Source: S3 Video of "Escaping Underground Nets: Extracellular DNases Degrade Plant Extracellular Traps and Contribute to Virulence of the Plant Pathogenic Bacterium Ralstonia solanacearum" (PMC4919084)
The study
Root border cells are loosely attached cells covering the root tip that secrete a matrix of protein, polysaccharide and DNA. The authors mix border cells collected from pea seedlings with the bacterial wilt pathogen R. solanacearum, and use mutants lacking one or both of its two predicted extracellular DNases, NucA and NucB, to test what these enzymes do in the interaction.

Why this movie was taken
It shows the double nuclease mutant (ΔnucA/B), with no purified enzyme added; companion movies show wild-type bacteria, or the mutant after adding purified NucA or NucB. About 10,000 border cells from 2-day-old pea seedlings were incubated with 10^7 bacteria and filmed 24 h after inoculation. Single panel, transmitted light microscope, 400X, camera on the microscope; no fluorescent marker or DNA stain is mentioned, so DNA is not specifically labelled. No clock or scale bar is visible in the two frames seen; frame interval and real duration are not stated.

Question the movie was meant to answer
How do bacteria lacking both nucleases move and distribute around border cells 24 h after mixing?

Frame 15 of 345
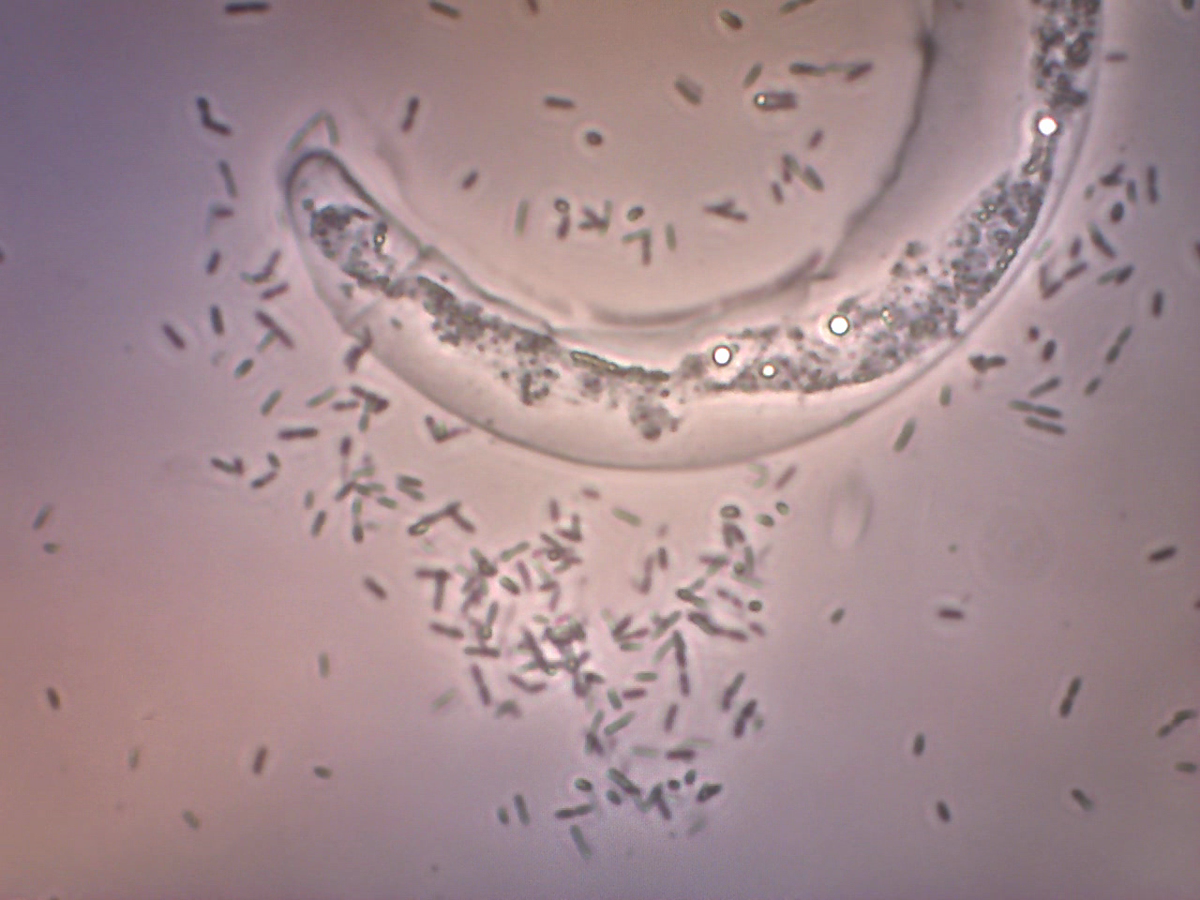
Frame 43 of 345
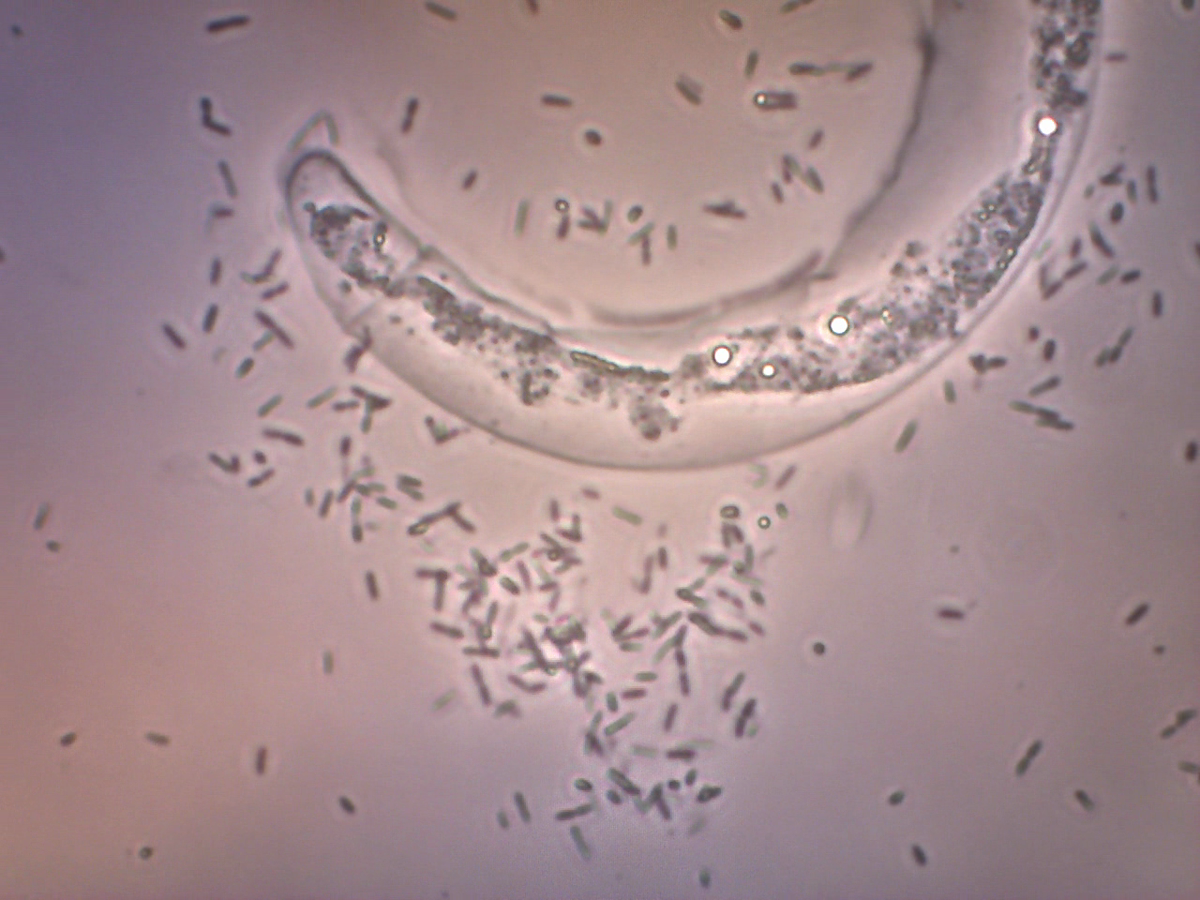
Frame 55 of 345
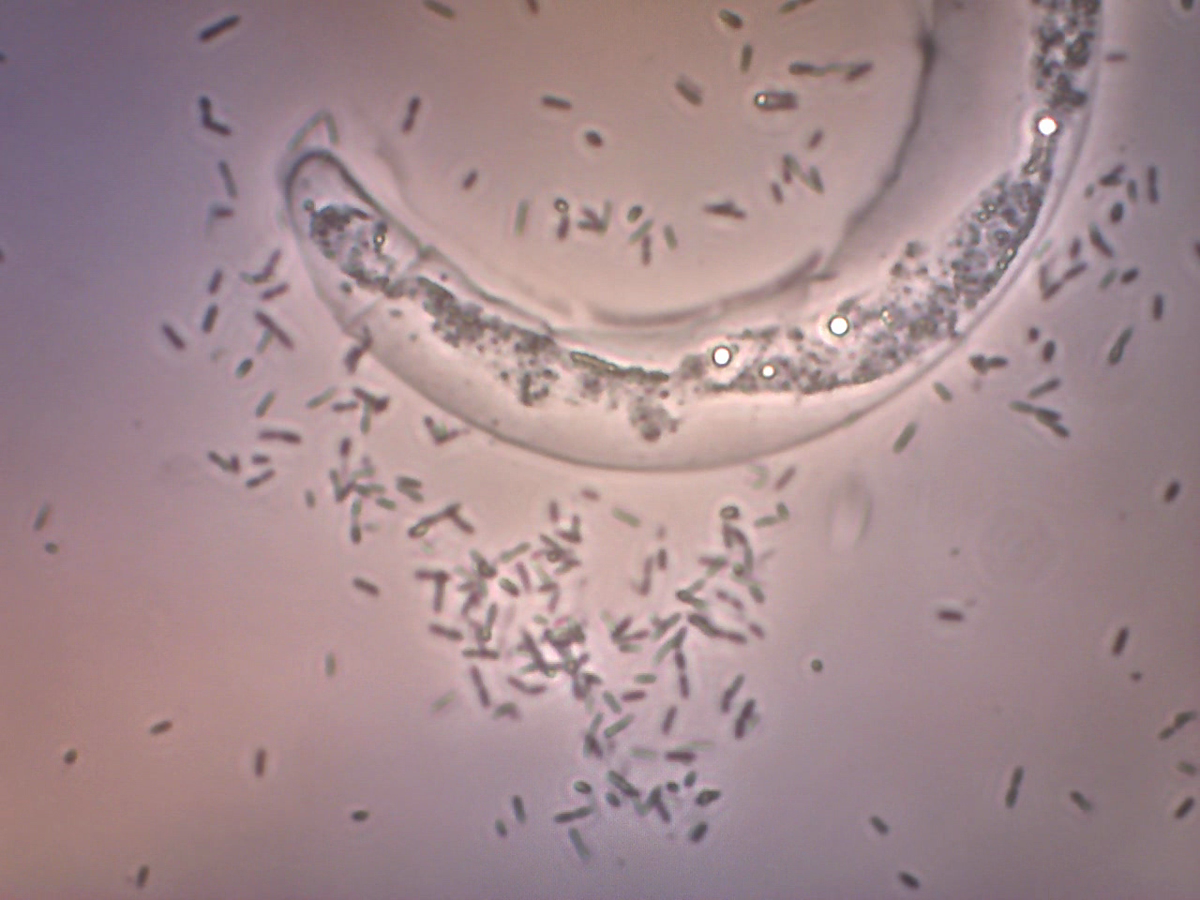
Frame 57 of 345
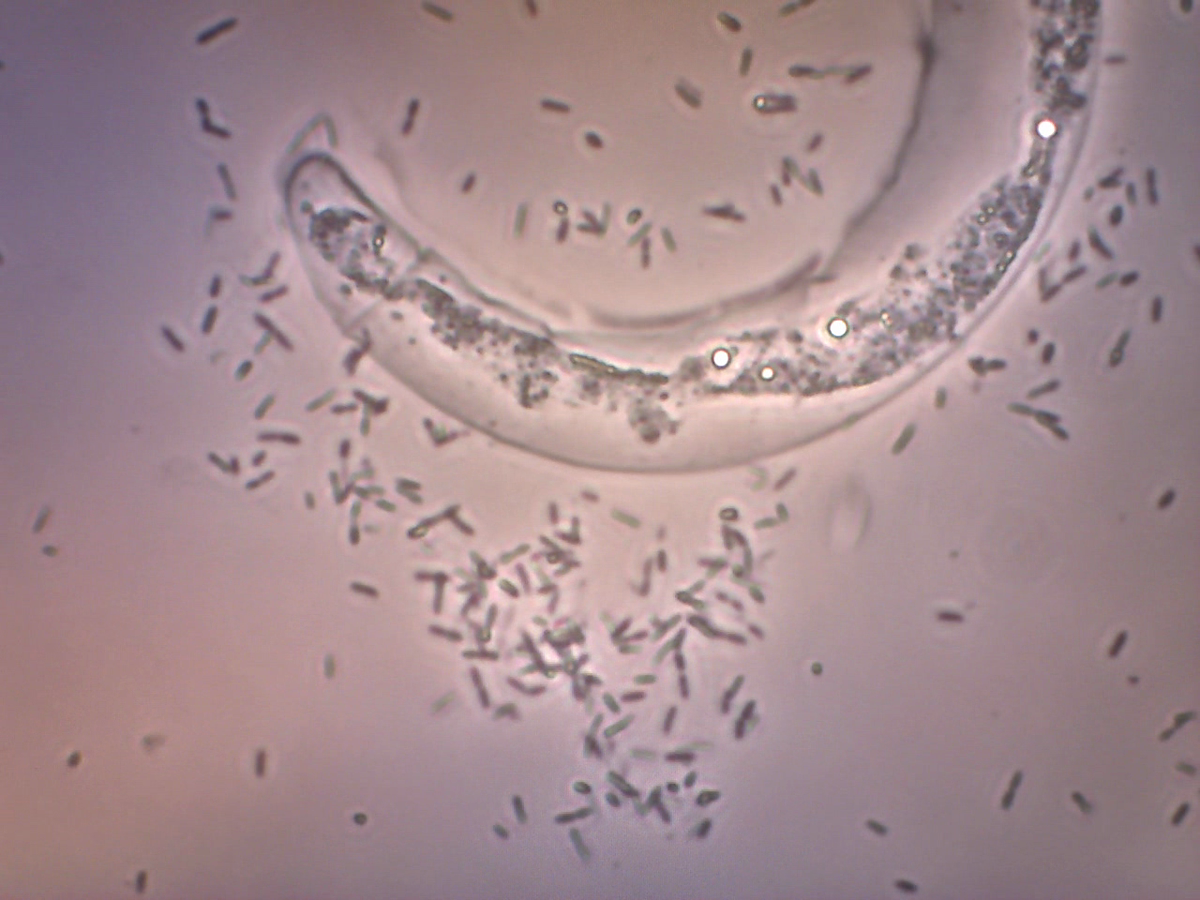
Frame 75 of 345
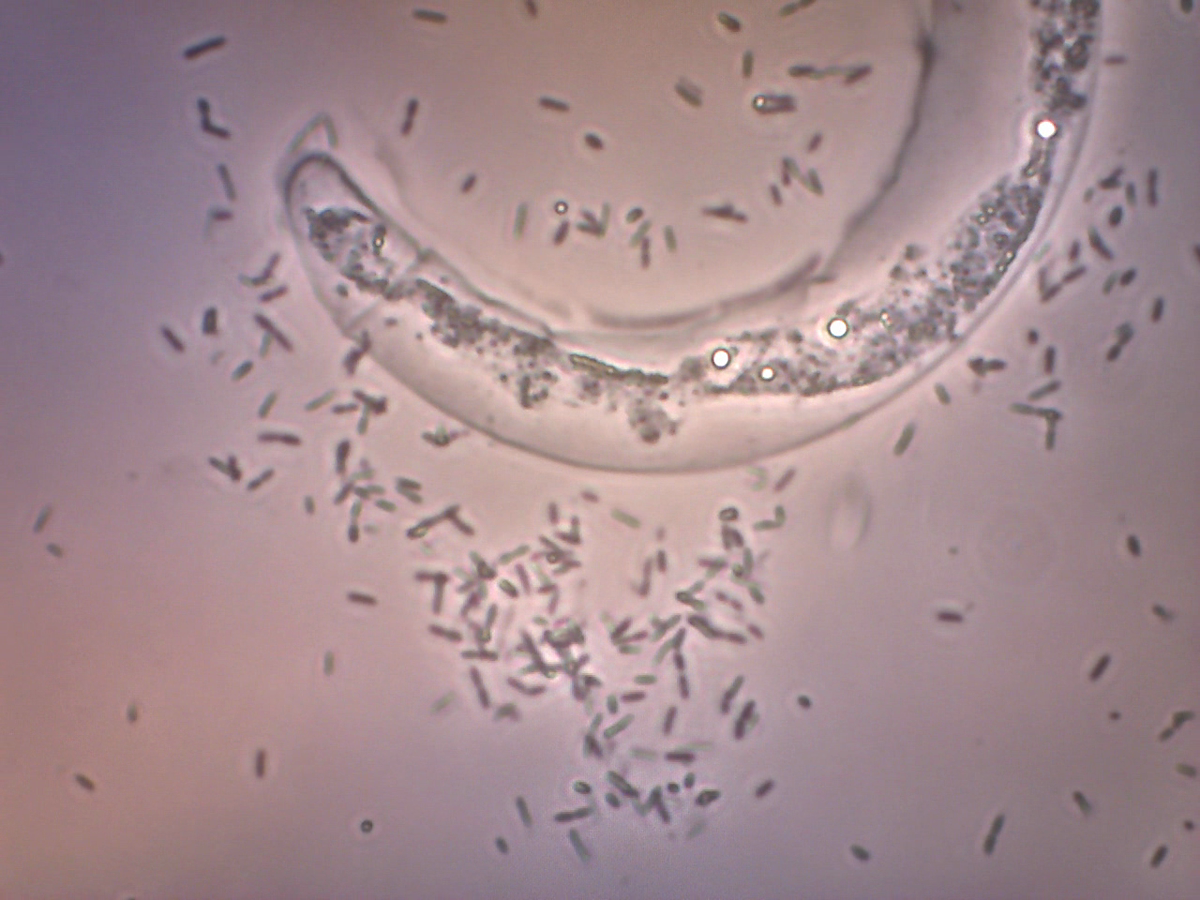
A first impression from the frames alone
One nuclease mutant moves inward in stop-and-go steps from held rod to held rod, while neighbours drift the other way, and ends in a chain that reaches the wall. Seen: a single rod starts outside the flank, rests against a held rod near frames 50-59, moves to a further-in rod by about 69-79 and joins the wall-side cluster by about 99-118. A rod that is probably the same one then bridges to a rod on the wall from about frame 211, and the chain persists to the end. Over the same frames, other loose rods a few body lengths away move outward along this flank. The notes describe the steps separately. Taken together they make a sustained inward path of several body lengths that one shared current does not easily explain. Established elsewhere: R. solanacearum has type IV pili, twitches, and is attracted to root exudates. Inference: pulling on neighbours or matrix, shortening of a matrix strand, a return flow at another depth, or a lucky diffusive path could each produce it. It matters because these mutants may also be recruited inward, not only fail to leave.

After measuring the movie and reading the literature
One bacterium relayed inward to a root cell
In one movie, one bacterium lacking its two DNA-cutting enzymes moved about five body lengths toward a shed root cell, pausing beside already held bacteria and scarcely slipping back, and ended almost motionless near the cell wall; what moved it is unknown.

The tests that would settle the cause could not be run: no beads, no pilus mutant, no DNase during filming, no time or length scale. What follows is one well-measured path, 1 complete case among 58 longer tracks in one field.

The source paper uses this movie to show that R. solanacearum lacking both secreted DNases stays trapped around pea border cells at 24 h. The question was whether one mutant also travels inward beside held rods.

It does. After drift correction one rod could be followed through all 345 frames, with constant size. It approaches from outside the left flank and pauses in a V against a held rod at frames 53-67, its lower tip almost fixed. It runs past a second held rod at 69-93, stops in the small wall-side cluster until about 182, moves again, and by about 226 bridges to a rod on the wall. It travels 165 px, about five body lengths, with no backslide larger than 2.6 px. Its jitter is about 2 px per frame at first and 0.2 at the end, with bursts during moves, as expected if a body gains attachments one after another.

Several measurements go against a wider claim. The nearest long rod first drifts outward, then turns inward toward the same cluster, then leaves, so the opposing drift is only partly right. Outside the wall arc, 9 of 24 tracks go inward and 15 outward. A partial second case at the right edge of the cluster moves inward with stops in frames 119-220, but is gone by 235. None of four other movies gave a matching case, though blur and coarse sampling make that weak.

The mechanism is untested. The path is too directed for an uncorrelated random walk, but the rod was chosen because it was striking. Held rods beside it do not deflect convincingly, so there is no positive sign of pulling. I favour passive transport with stepwise catching and pivoting, since free rods nearby also run inward at similar speeds. Pilus pulling remains possible because this species twitches and Caulobacter walks stepwise with pili. A shortening strand is also possible.

The passages and figures of the paper that I opened (Figs 1 and 4, S1 Fig) do not describe the event, and the searches found no stepwise relay in a root trap. What is left as new is a single-cell view of late, stepwise, nearly irreversible inward passage. It is not evidence of active recruitment, or that the missing nucleases cause it.

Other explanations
1. Pilus-driven pulling on neighbours or matrix, about 20%. FOR: R. solanacearum has type IV pili and twitches (PMC7056806); directed stop-go moves with almost no return. AGAINST: no convincing anchor deflection (rigid anchors need not move); no pili seen; no pilus mutant; no speed in um/s.
2. Shortening or recoil of a matrix strand, about 12%. FOR: strands exist in these traps (Fig 1; S1 Fig). AGAINST: no strand visible on the path, held rods beside it do not shift, the rod pivots independently.
3. Unaided diffusion, about 8%. FOR: picked from dozens of tracks. AGAINST: net 5.6 times the rms of an uncorrelated walk, step autocorrelation 0.44.
4. Swimming or chemotaxis, about 4%. AGAINST: slow, no runs; 15 of 24 tracks outside the arc went outward.
5. Tracking artefact, about 1%. AGAINST: unbroken track, constant area, drift corrected, visual check.

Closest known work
Nearest: PMC4919084 (source, opened by keyword): same movie; reports retention of the mutant, not arrival or a stepwise inward path.
PMC10630192 (opened by keyword): rhizobacteria active in suspension show minimal movement after adhering to pine root mucilage. Same: capture in a root trap. Differs: no single-cell path in the passages read, no nuclease mutant.
PMC7056806 (opened by keyword): R. solanacearum pili are needed for twitching and root attachment. Same: species, possible motor. Differs: no movement in border-cell traps in the passages read.
PMC6581867 (opened by keyword): Caulobacter walks stepwise against flow by pilus retraction. Same: stop-go movement of an attached rod. Differs: species, flat surface, pili demonstrated.
LEFT AS NEW: one measured single-cell path of stepwise, nearly irreversible inward passage beside held bacteria. PMC6476171 and PMC9947496 were seen in search only.

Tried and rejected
Stage drift and splices: one jump of about 3 px, corrected. Identity switching: rejected by the unbroken track. Anchor deflection as a sign of pulling: none convincing; weak if anchors are rigid. General inward bias: not found, 9 of 24 inward and 15 outward. Capture versus release: 3 and 2 flagged, but several are free or drifting tracks, so no ratio is claimed. The first cross-movie script returned nothing; a lighter one with a main-movie control was run. Could not be run: local flow at the rod's depth (no beads), pilus, chemotaxis and DNase tests.

